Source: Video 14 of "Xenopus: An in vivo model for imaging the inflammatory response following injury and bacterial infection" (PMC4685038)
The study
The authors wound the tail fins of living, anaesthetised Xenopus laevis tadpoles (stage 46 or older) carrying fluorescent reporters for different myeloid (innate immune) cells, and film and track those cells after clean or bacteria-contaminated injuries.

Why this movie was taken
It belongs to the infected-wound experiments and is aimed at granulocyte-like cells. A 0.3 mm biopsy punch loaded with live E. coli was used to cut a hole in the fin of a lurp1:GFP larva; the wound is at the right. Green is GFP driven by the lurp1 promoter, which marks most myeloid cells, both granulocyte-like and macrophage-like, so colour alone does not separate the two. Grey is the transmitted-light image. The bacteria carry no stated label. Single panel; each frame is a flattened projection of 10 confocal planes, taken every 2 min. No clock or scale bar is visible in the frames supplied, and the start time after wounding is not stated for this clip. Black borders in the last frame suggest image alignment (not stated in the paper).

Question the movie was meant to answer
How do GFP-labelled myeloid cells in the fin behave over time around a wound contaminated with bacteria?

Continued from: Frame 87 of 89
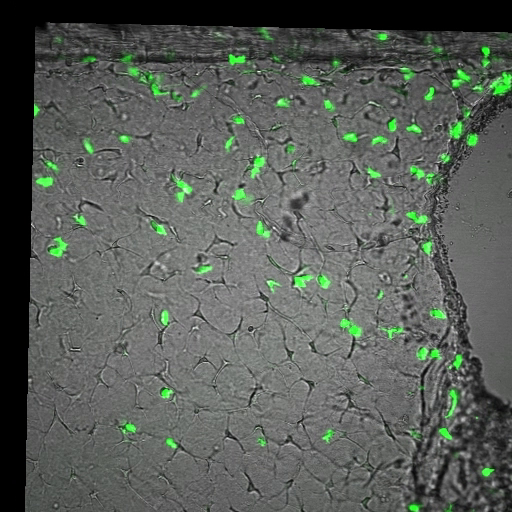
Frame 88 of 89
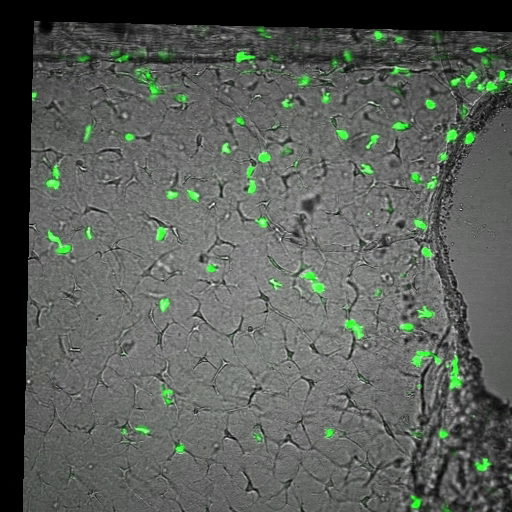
The bright group in the wound's corner comes apart within two minutes into several separate myeloid cells near the muscle. My suggested local accumulation there was therefore mostly brief crowding, though the corner stays well populated.

Between the upper margin and the vessel loop, the woundward bias weakens: several cells shift about half a cell length back into the fin, even though parts of the surrounding mesenchyme spring slightly woundward as the jolted tissue recovers. They are therefore crawling back, not carried, and one settles against a mesenchymal process. Margin cells mostly hold position and round up. Below the vessel's end, one cell backs off the edge with several protrusions as a branched neighbour compacts and nears it, so arrival and departure again coexist.

Beside the compacted tissue, the cell stretched along the mass apparently pulls back to join a margin cell as one long body, probably by overlap. The deepest cell spreads lobes and retreats slightly, so penetration is reversible.

Farther away, a touching pair parts. Many cells drift woundward, but the dark material and some of the recoiling tissue do too, leaving carriage possible.

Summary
The fin's myeloid cells survey loose matrix by amoeboid crawling: they extend lobes, choose one leading edge, contract, pause and turn. Wound or bacterial attractants probably bias this movement without dictating it, while the cut edge, vessel wall and mesenchymal processes probably serve as tracks and footholds.

The clip spans about 116 min, since every third file frame repeats the one before. At 0 min the edge was ragged and few labelled cells were near it. Over the first 20–26 min bunched tissue unfolded, carrying the edge outward, and cells near the damage advanced; a smooth band then lined the upper cut. From about 26–38 min a woundward tendency appeared beyond the vessel loop, with cells crossing the vessel, probably outside its lumen, and regrouping on its wound side (to about 58 min). Average woundward drift of distant cells rose from roughly one cell length per 45 min early to one per 7 min at 82–116 min, though retreats continued. Cells slid along the margin, and from about 92–96 min one moved deeper into the compacted tissue. Cells within about four cell lengths of the settled margin rose from about 9 at mid-clip to 14 near the end, but groups still dissolved and individuals still left.

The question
The movie answers this partly. It shows clearly that lurp1:GFP cells stay motile for nearly two hours and accumulate gradually and reversibly, without forming a stable swarm: few cells lie at the edge in frame 1, and more by frames 73 and 88. Frames 63–70 best show distant woundward crawling against still mesenchyme; frames 55 and 76 show groups dissolving; frames 73 and 81 show entry into damage. In zebrafish too, neutrophils at wounds balance clustering (Cxcr1) against two-way wandering and dispersal (Cxcr2) [PMC6856356]. Tissue deformation early and dark material sliding woundward late (frames 82–88) make some displacement ambiguous. The movie cannot show what infection adds: it has no matched clean wound, and the study's clean-wound clips (Supplementary Videos 6 and 10), where cells do pack at the edge, differ in field and timing. Bacterial uptake is not resolvable, nor which cells are granulocyte-like, although the infected-wound macrophage clip (Supplementary Video 13) shows only a handful of labelled cells in the fin, so many here may be.

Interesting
The dark material moved about 12 cell lengths across nearly stationary mesenchyme, first toward the muscle, then briefly trunkward, and finally toward the wound. It may report an epidermal layer sliding over the matrix. I am moderately sure it moves independently of the mesenchyme, less sure it lies in skin. A membrane-labelled epidermis imaged with depth would test this.

One GFP-positive body reached the upper margin by about 12 min and then stayed within about half a cell length, just outside it, until the end. It faded and shrank by 20 min but brightened again after 75 min, so steady fragmentation is unlikely. It could be a retained, extruded or dying cell, in contrast to the mobile cells inside; a death dye would decide.

The vessel loop, distinct through frame 55, is partly lost in frame 73 and hard to trace by frame 88. A focus change is the likelier cause, since mesenchymal cells grow darker and bolder and the dark material blurs over the same period, but narrowing or collapse is not excluded. An endothelial reporter with intravascular dye, comparing clean and infected wounds, would distinguish these.

